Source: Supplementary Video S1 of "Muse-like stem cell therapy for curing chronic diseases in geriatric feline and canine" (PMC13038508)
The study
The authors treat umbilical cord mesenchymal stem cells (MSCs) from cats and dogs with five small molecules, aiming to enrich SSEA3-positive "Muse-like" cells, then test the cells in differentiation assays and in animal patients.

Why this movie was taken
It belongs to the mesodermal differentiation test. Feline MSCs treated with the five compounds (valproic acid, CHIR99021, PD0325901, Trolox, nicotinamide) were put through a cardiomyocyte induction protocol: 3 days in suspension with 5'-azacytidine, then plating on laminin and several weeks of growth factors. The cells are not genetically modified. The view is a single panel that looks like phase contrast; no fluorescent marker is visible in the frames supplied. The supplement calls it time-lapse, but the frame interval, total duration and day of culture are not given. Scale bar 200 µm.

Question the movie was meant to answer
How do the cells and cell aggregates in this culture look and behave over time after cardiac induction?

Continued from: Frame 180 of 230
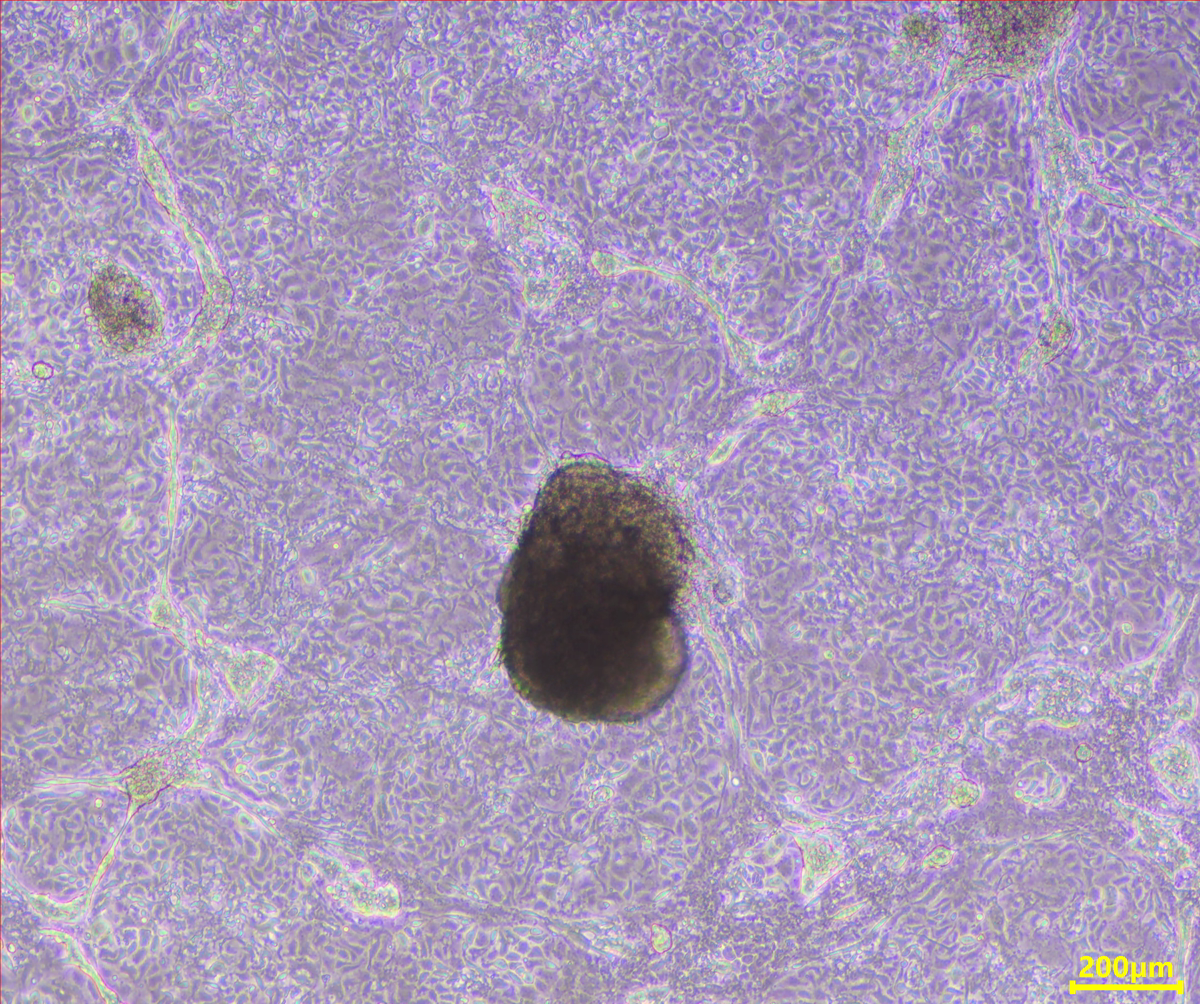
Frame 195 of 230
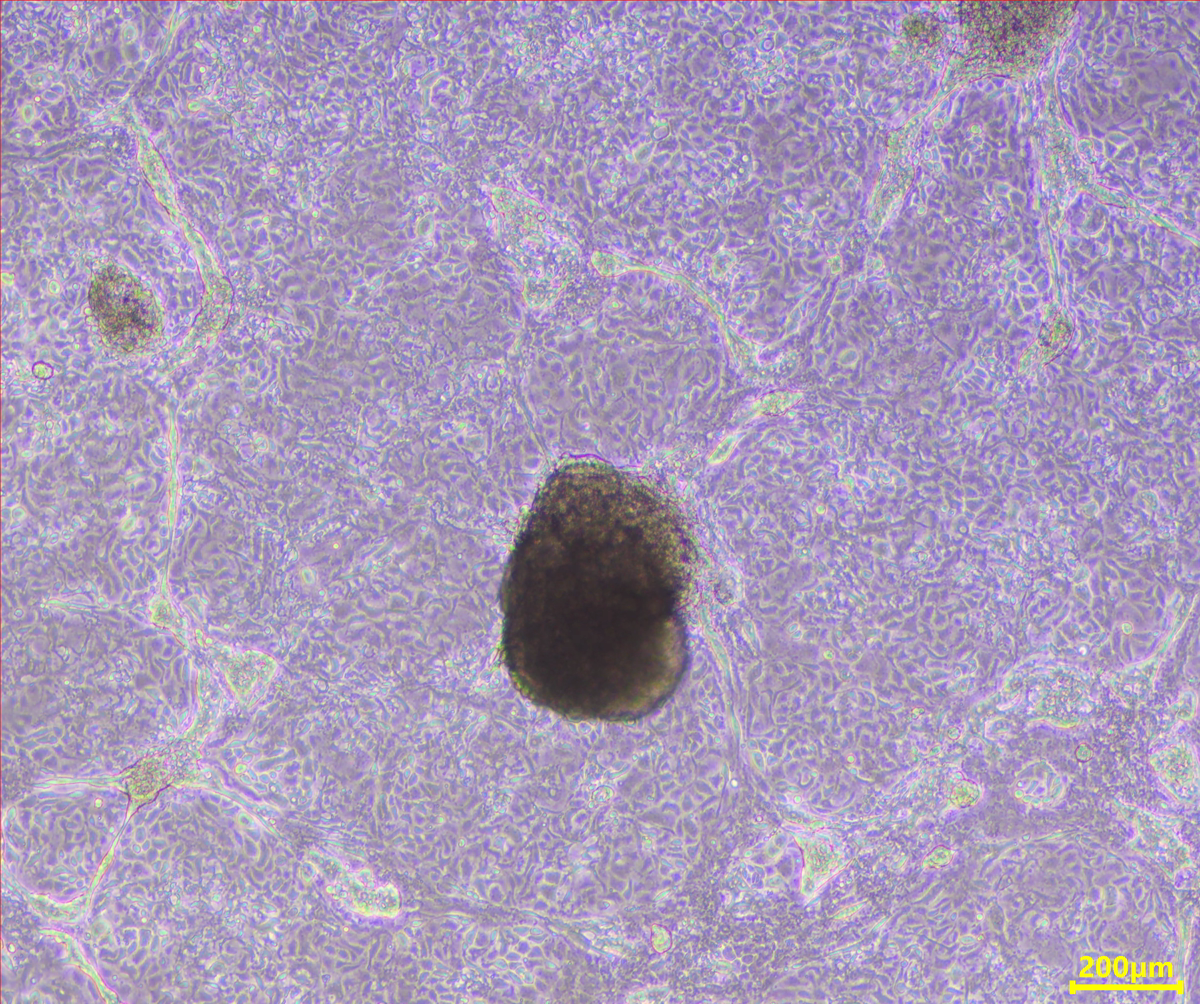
The network repeats its whole sequence: the main aggregate finishes its second contraction, holds it and is well into relaxation, while the second aggregate and cords complete a briefer twitch. The second aggregate peaks at frame 184, is half released by about 187 and is close to rest by 190, with most cords on the same course. The marginal rounded mass again changes late, from about frame 184.

In the main aggregate the notch draws in by about 6 µm more by frame 187, nearly all of it by 182. It starts to ease at about 189 and by frame 195 has opened by roughly 12 µm, with the lobe 5 to 8 µm outward and the opposite shoulder's bulge subsiding. The lobe darkens as cells probably slide back into the light path.

The main aggregate spends about 16 frames beyond half-shortening in both beats, and the second aggregate about 6 in both. Such repeatable, site-specific durations suggest internally timed processes: in cardiomyocytes, action potential length and calcium removal would set them. Slow-wave smooth muscle could also repeat this way, and with the frame interval unknown, duration cannot separate them. Recovery is still partial.

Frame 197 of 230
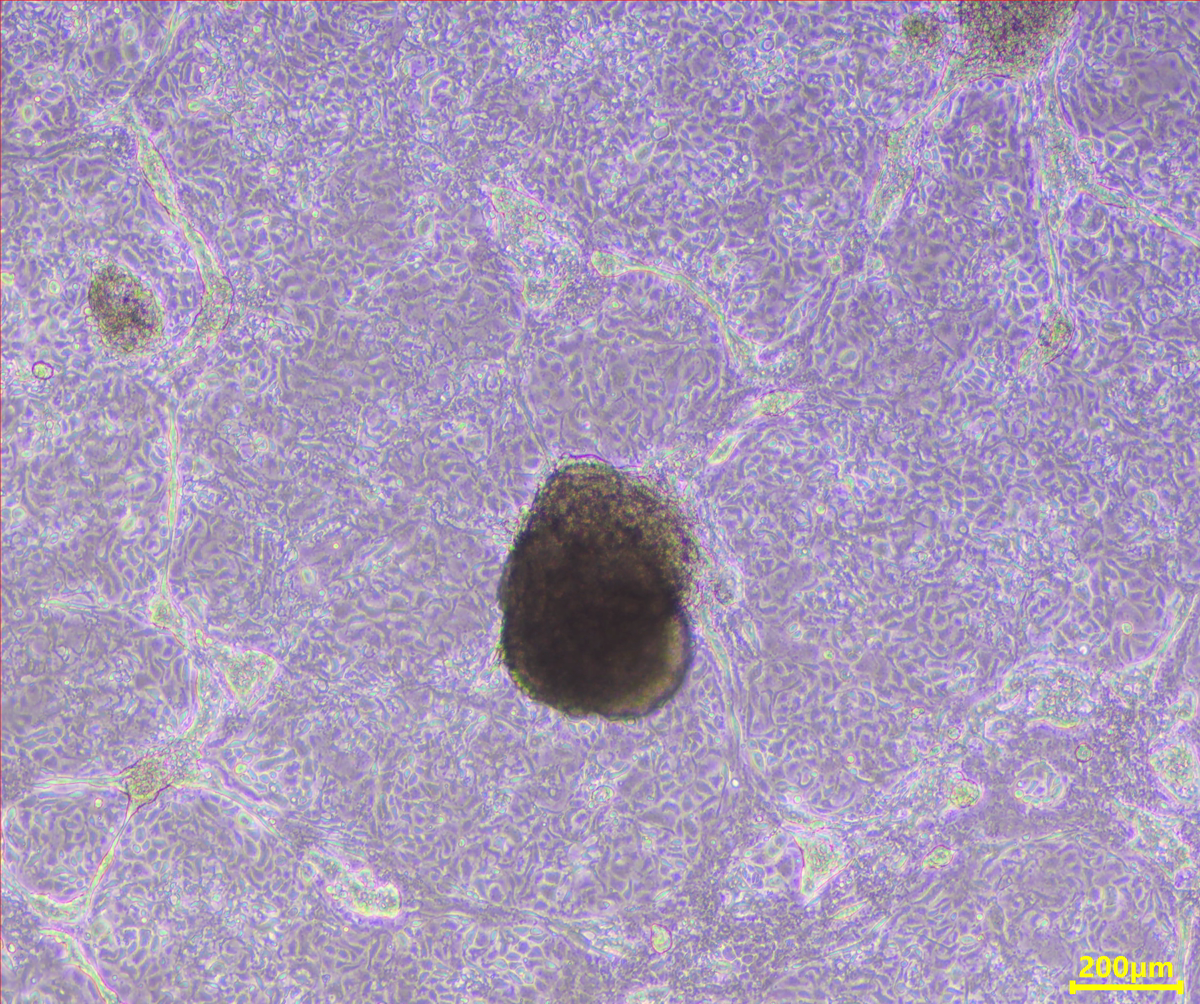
The aggregate is now finishing the fast part of its second relaxation, retracing the path of the first. Over two frame steps the notch fills by roughly 8 µm to a shallow dent, the pale flank lobe moves outward by about 2 to 5 µm, and the smooth end draws back by about 7 µm, so the body widens again as it shortens. The lobe's translucent area shrinks to a rim while the granular end regains its resting pattern, the combination seen by frame 96, so cells are probably sliding back along the same routes.

The return involves flank, tip and interior together, which suggests that force falls across the contractile mass nearly in step, with stretched matrix supplying the recoil. In coupled cardiomyocytes, calcium removal would do this, but other coupled muscle could too. About four-fifths of the second squeeze is now reversed, which strengthens the case for recurrent contraction by the same cells. Neighbours pulled toward the notch are nearly back in place, and the cords and second aggregate have already relaxed.

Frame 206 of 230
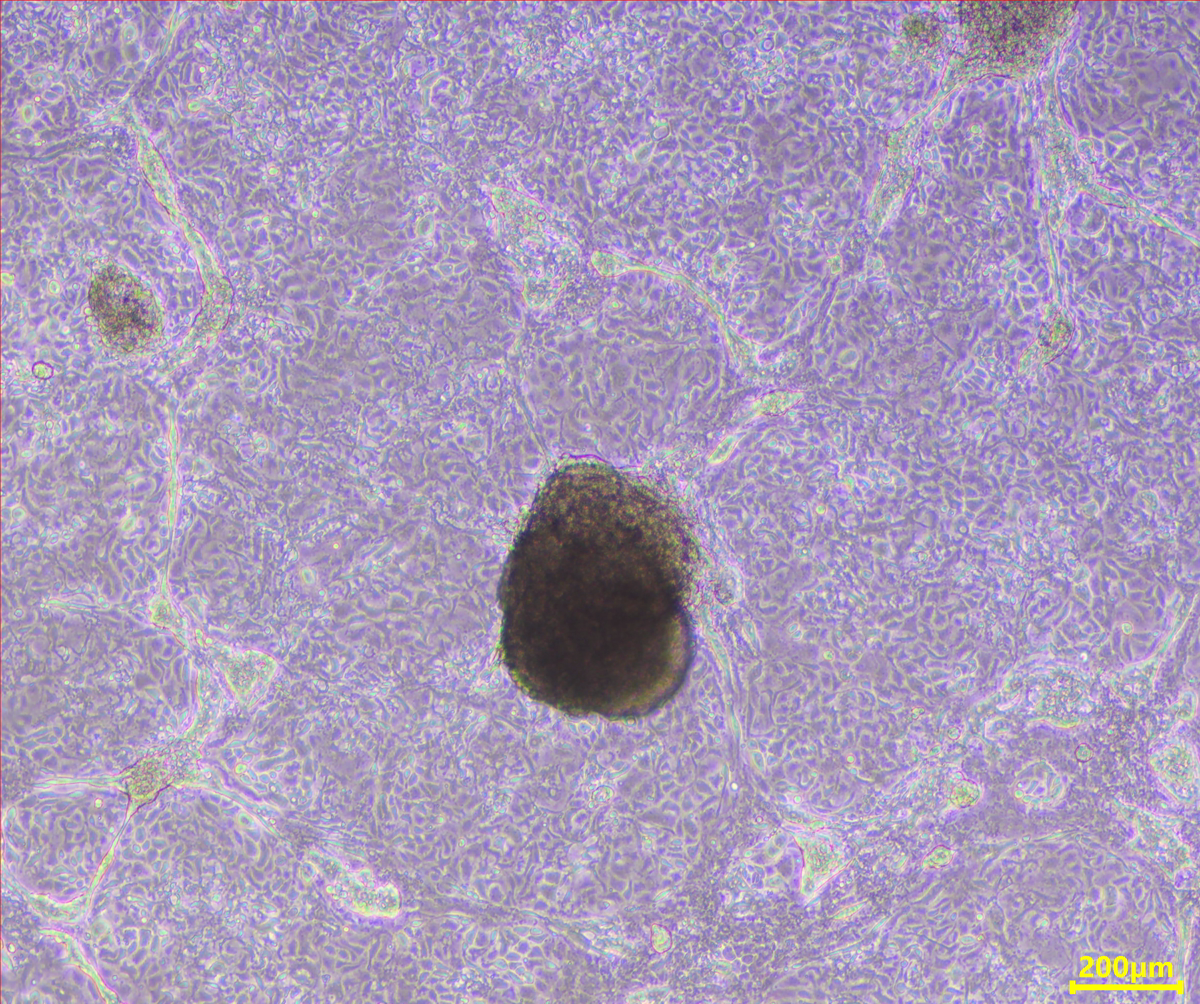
The aggregate completes its second relaxation and settles back to rest, so the movie now holds two full contraction–relaxation cycles. The flank lobe eases outward by only a few more micrometres, mostly by about frame 201, and the notch stays a shallow dent. The mottling in the granular end and upper body loosens and passes slightly more light, probably as cells spread back out. After that the outline barely moves, and the sheet stays still throughout.

This small, slow tail matches the first cycle's, as expected if the same matrix and cell contacts recoil viscoelastically once active force has gone. The near-complete return also means that contraction leaves little lasting deformation, unlike traction that compacts tissue. If these are cardiomyocytes, cytosolic calcium is probably low again while pacemaker-like cells drift toward threshold.

At the one measured spacing, about 100 frames, the next contraction would fall after the movie ends, so continued rest would be compatible with a regular rhythm but could not prove it. Cardiac identity remains equally open.

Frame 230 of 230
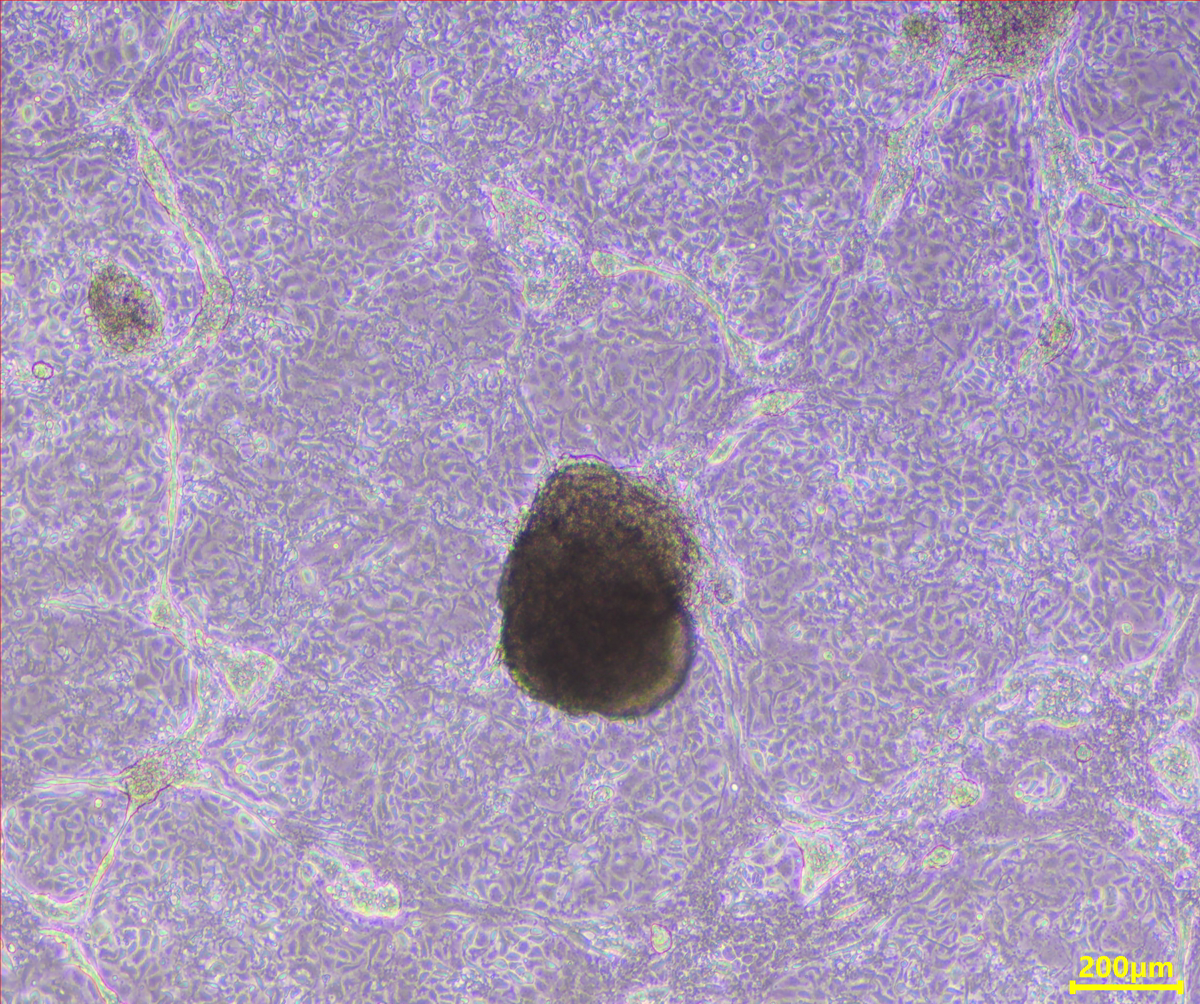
The aggregate rests through the end of the movie, with its cells still settling. The notch eases outward by nearly 3 µm more, ever more slowly, while the flank lobe gains at most a couple of micrometres. No third contraction begins, and the second aggregate, the cords, the smaller clump and the flat sheet stay at rest.

This slow tail has the same pattern as the settling before frame 25, while the sheet stays sharp, so it supports reading that first change as the end of an earlier contraction.

Overall, the main aggregate contracted twice along the same path and recovered its shape each time, and both times a second aggregate and the cord network twitched within a few frames of it. This fits spontaneous muscle-like activity spreading through a coupled network, probably paced in or near the main aggregate, which moved first in both beats. Calcium imaging, sarcomere staining for cardiac troponin and a known frame interval would be needed to separate cardiomyocytes from other contractile cells and to give a beat rate.

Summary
Umbilical cord mesenchymal stem cells, probably feline, were pushed toward heart muscle with 5'-azacytidine, laminin and growth factors. They formed a confluent sheet carrying dense aggregates joined by cords. The main aggregate opened the movie in the last recoil of an earlier contraction, then contracted twice. It shortened abruptly at frames 75–76: the notch above its pale lobe drew in by almost 30 µm by frame 82, while the smooth end pushed out by about 16 µm, as expected when nearly incompressible tissue is squeezed. It held to about 86, was mostly relaxed by 96 and settled slowly. The same cells repeated the sequence from 177, held to about 189 and were mostly relaxed by 197. Each time, cords began to shift within one to four frames and a second aggregate about 1.1 mm away contracted two or three frames later, for a shorter time. The flat sheet between cords did not measurably move, except where cells beside the aggregate were dragged. Coordinated force probably came from coupled muscle-like cells, with stretched matrix supplying the recoil. Calcium, voltage, sarcomeres and the troponin signal named in the video legend are not visible.

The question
The movie answers this partly. It shows clearly that, after induction, two aggregates and the cords joining this culture contract and relax twice in near synchrony on an otherwise still sheet. Recovery after each squeeze argues against slipping or one-way compaction. Main-aggregate onsets lie 102 frames apart; the shape at frame 1 suggests an earlier onset about 93 frames before the first, so activity recurs but exact regularity is not established. The companion canine movie also shows an aggregate contracting twice, about 100 frames apart. Without a frame interval there is no beat rate. Without markers or an untreated control the movie cannot prove cardiomyocytes, exclude smooth muscle or credit the five compounds. Caution is warranted because, in other work, 5-azacytidine made mesenchymal progenitors express cardiac markers without forming contractile cardiomyocytes [PMC3546995]. Long-term change is not shown.

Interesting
1. The main aggregate leads the second one in both beats, by two then three frames, and the cords move between or alongside them. Excitation probably spreads through the cords, since cardiac fibroblasts can connect cardiomyocytes electrically [PMC3123623] (high confidence in the order, moderate in coupling). A source outside the field is possible, because distance from the main aggregate does not clearly predict the timing. Calcium imaging at known speed, cutting a cord, connexin-43 staining and gap-junction block would test this.

2. The main aggregate stays beyond half-shortening for about 16 frames per beat, roughly a sixth of the interval, whereas the second aggregate does so for only about 6. Both values repeat. Cell type, action potential length, calcium removal or mechanical load may differ (high confidence in the difference, low in the cause). Voltage dye with L-type calcium-channel or funny-current blockers would help.

3. The strongest inward pull recurs at the notch, and the opposite shoulder bulges in both beats, so a fixed contractile group may lie there (good confidence in the pattern, low in the cause). Troponin and smooth-muscle myosin staining of sections could identify it. Attached cells are dragged by a few micrometres at most, fading beyond about 75 µm, which traction microscopy could turn into force.

